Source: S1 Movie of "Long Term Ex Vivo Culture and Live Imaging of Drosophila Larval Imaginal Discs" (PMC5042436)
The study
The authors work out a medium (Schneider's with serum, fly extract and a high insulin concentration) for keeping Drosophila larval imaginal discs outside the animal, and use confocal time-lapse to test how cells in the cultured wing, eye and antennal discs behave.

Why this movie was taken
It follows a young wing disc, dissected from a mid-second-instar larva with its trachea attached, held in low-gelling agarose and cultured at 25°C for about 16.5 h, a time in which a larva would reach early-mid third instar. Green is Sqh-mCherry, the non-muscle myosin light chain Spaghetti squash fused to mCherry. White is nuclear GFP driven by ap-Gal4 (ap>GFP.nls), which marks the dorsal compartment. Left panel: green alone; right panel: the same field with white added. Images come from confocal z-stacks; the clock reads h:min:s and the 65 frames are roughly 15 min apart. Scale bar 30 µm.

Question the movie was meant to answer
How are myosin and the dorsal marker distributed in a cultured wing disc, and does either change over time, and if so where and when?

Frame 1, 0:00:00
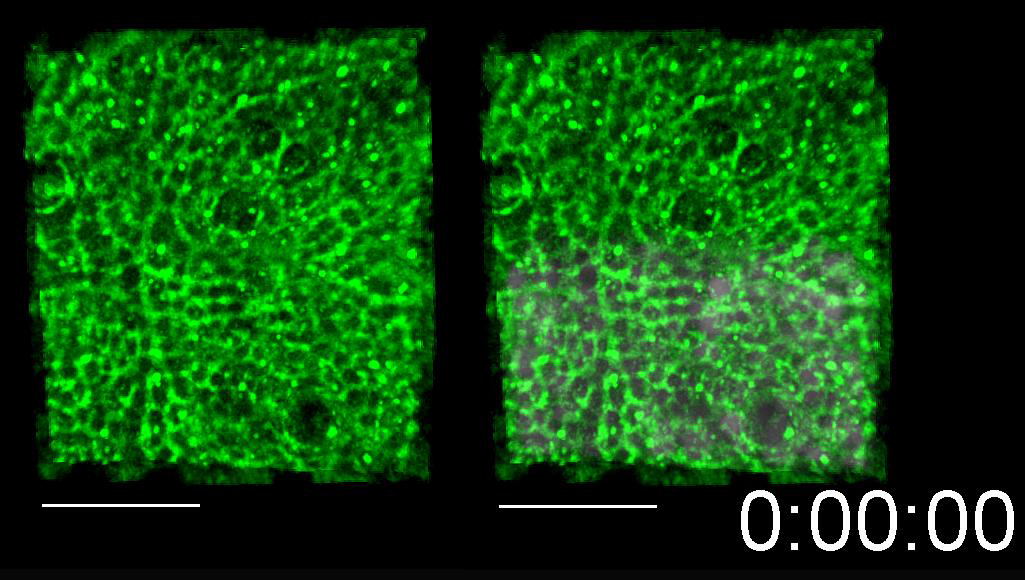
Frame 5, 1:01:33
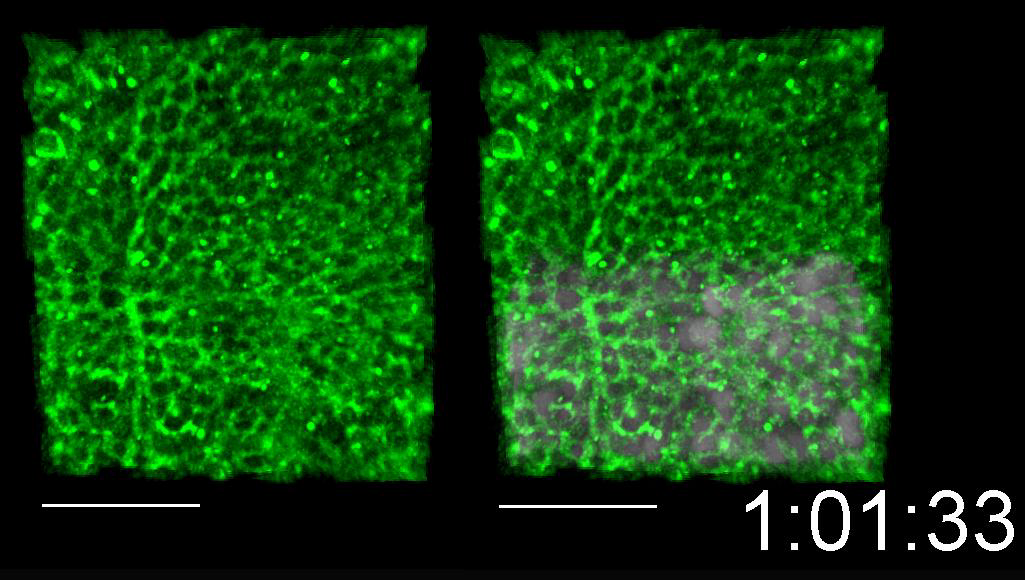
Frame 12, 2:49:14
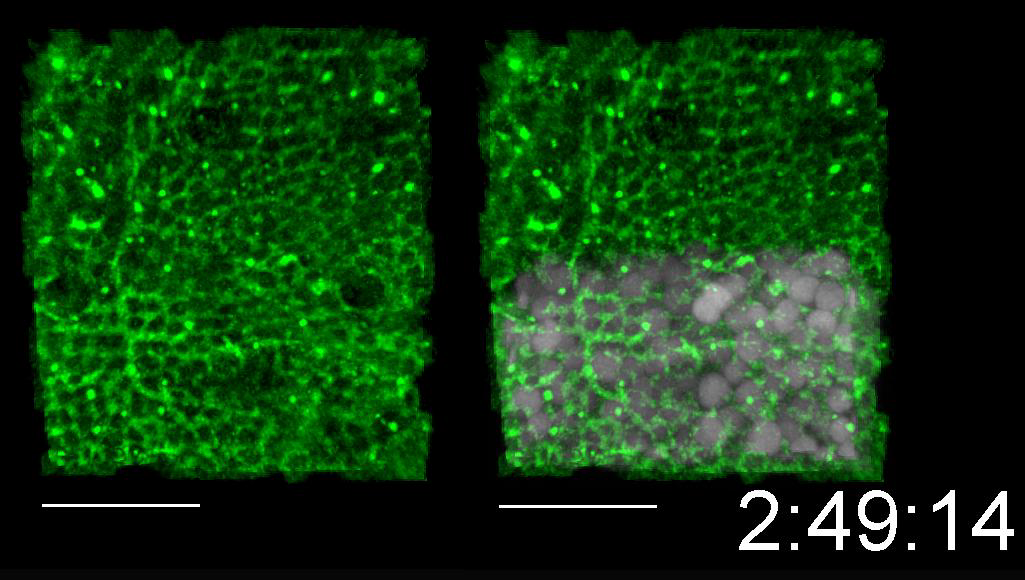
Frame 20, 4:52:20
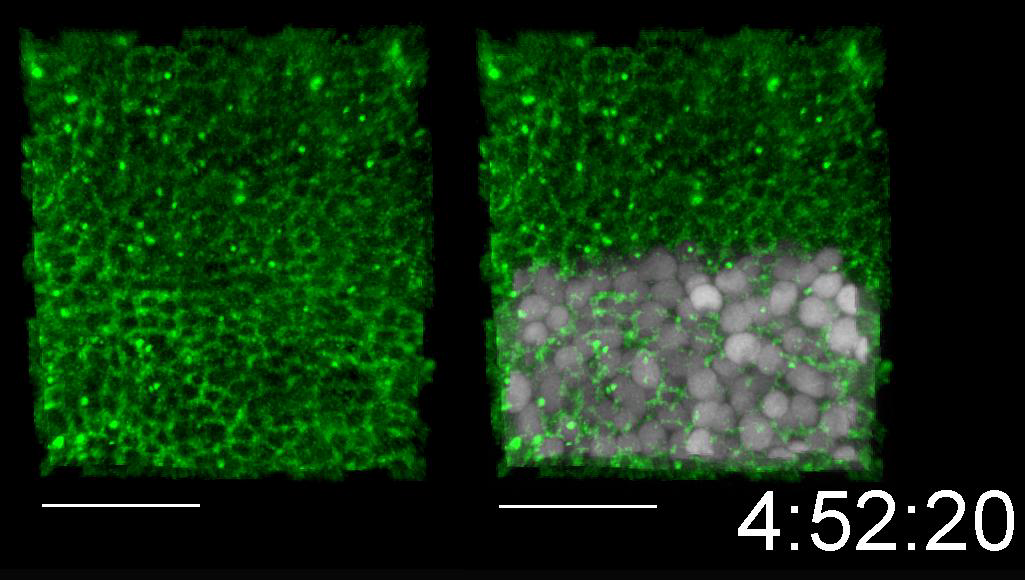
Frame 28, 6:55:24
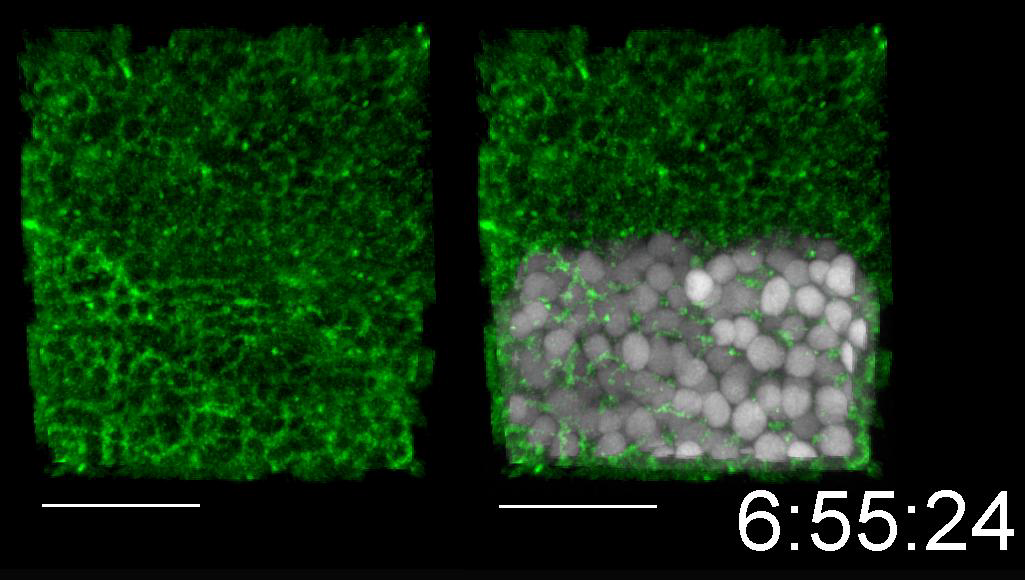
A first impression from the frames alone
A myosin line crosses the dorsal-ventral interface early and dissolves before the parallel line forms. Seen: aligned segments sharpen by 1:01-1:16 into a nearly continuous, slightly bent line through both territories, with cells lined up beside it. It fragments by 4:52 and persists as a file of junctions that moves with the tissue. The background predicts nothing in this orientation. Known: older discs enrich actomyosin at the anterior-posterior boundary. Inference: this may be an early anterior-posterior actomyosin alignment, with the two boundary alignments dominating in sequence. A shallow fold, a relaxation after dissection or a depth change are alternatives.

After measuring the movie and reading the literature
Early myosin line crosses the dorsal-ventral border
In one young cultured fly wing disc, a nearly straight line of motor protein runs at right angles to the dorsal-ventral border during the first three to four hours, lies over a dip in the nuclear marker, and is gone by five hours, before the known line along that border; what makes it is not known.

The test that would name this line cannot be run: the movie has no posterior marker, no cross-section and no second disc. What follows is one line in one disc.

A young wing disc carries an anterior-posterior division from the embryo and gains its dorsal-ventral border later. The movie was made to show the dorsal-ventral myosin cable at about 16 h. The first reader noticed an earlier line running the other way.

It is there. A row of myosin-bright cell edges sharpens from a segmented file at time 0 to a nearly continuous line at 1:01-1:16, crossing ventral and dorsal tissue, close to perpendicular to the apterous front in the two frames measured. It beats all 39 comparison windows, at any angle, in 8 of the first 19 frames and in 0 of the later 46. In the other 11 early frames at least one window equals it, so it is intermittent. By 4:52 it is within background (z 1.55); the remnant the first reader saw after that was not detectable. Early frames dimmed to late brightness, with noise matched or doubled, still show it in 8 of 8, so it did not merely bleach away. The dorsal-ventral line scores highest at the end (z 4.0).

The cause is open. An anterior-posterior boundary fits the orientation and the age: that boundary is smooth from the first instar, and transient myosin marks a forming one in the pupal abdomen. Against it, dorsal nuclei are dimmer under the line, 0.84 of the level about 8 um away, lowest of six bands in 8 of 10 frames. Nuclei may lie deeper there, in a bend or groove, or express less GFP. The source blames disc curvature for weak nuclear signal on the left. Curvature alone does not explain the timing well: a trough remains in frame 20 and in frames 36, 46 and 61, though not in frame 26, and cells beside the line are not narrowed in a rough segmentation. A groove at the boundary would satisfy both.

The paper does not mention the line. Its figure skips the hours when it is clear, and its one in vivo panel of that age shows no obvious equivalent. The third supplementary figure has no myosin.

I put the A/P boundary at 40%, a groove or bend at 38%, dissection stress at 14%. Sqh with an engrailed reporter in fresh and cultured second-instar discs, with cross-sections, would decide.

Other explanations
(1) Shallow groove or bend, about 38%. For: ap>GFP brightness on the line averages 0.84 of that about 8 um away, against 0.94-1.13 for five control bands; it is the lowest of the six bands in 8 of 10 frames (not frames 3 and 17). Trough minimum is within -8 to +6 px of the line in 10 of 10 frames, but these are the same nuclei over time, so one case, not ten. The source legend cites disc curvature for missing nuclear signal on the left. White is not simply hidden by green (pixel-scale correlation +0.04 to +0.15). Against curvature alone: a trough is still at x 133 in frame 20 when the line is lost, and at x 111-123 in frames 36, 46 and 61; but in frame 26 the minimum is at x 65, so persistence is not unbroken. Cells beside the line are not narrowed (log height/width -0.03 +- 0.03 and -0.08 +- 0.02; rough, unvalidated segmentation). A groove at the A/P boundary would satisfy both readings. The trough could also be lower ap-Gal4 expression.
(2) Stretch or relaxation after dissection, about 14%. For: sharpens in the first hour then fades; trachea and threads pull on second-instar discs (PMC3473014). Against: weakest at time 0.
(3) Focus or depth change, about 5%. Against: fine-scale sharpness near the line not reduced at frames 19-26; bleaching itself excluded by a check. Depth change cannot be fully excluded without the stack.
(4) Chance alignment of cell edges, about 3%; a check speaks against.

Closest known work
Nearest opened: PMC10022687, myosin and F-actin transiently about twofold at a newly forming A/P boundary of pupal abdomen, bulk level by 60 min; its introduction cites Rudolf 2015 for Hedgehog-dependent myosin at the A/P boundary of larval wing discs (that paper not opened). Same: transient myosin at such an interface. Different: tissue, age, and there the boundary is marked and newly formed, whereas here it is unmarked and would be old. PMC3473014 (opened): smooth A/P boundary from first instar in vivo, no myosin. PMC4995041 (opened): transient actomyosin at the DV boundary in early third instar. PMC3581558 (opened): actomyosin at disc boundaries. PMC5126554 (opened in passages): A/P fold suppressed in the wild-type wing disc; the passages returned describe no second-instar fold. PMC4256218 (opened, search words gave no match). PMC6838681 (abstract only): fold positions. Left as new: the second-instar age, the perpendicular line and its loss before the DV line, in one disc, identity unproven. Seven searches found no such report; closed papers were not reachable.

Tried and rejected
First score was dominated by field borders, replaced in a check and tested with matched windows in a check. Overlay in a check was drawn 12 px off, display only. Dimming or noise as cause of the loss: rejected, 8 of 8 frames. Green hiding white as cause of the trough: rejected. Tortuosity 1.03-1.08 dropped as evidence because the path search penalises bending. Two rounded cells flanking the line in frame 6 dropped as barrier evidence: 15 min spacing is too coarse and a rounded cell interrupts the line in frame 4.

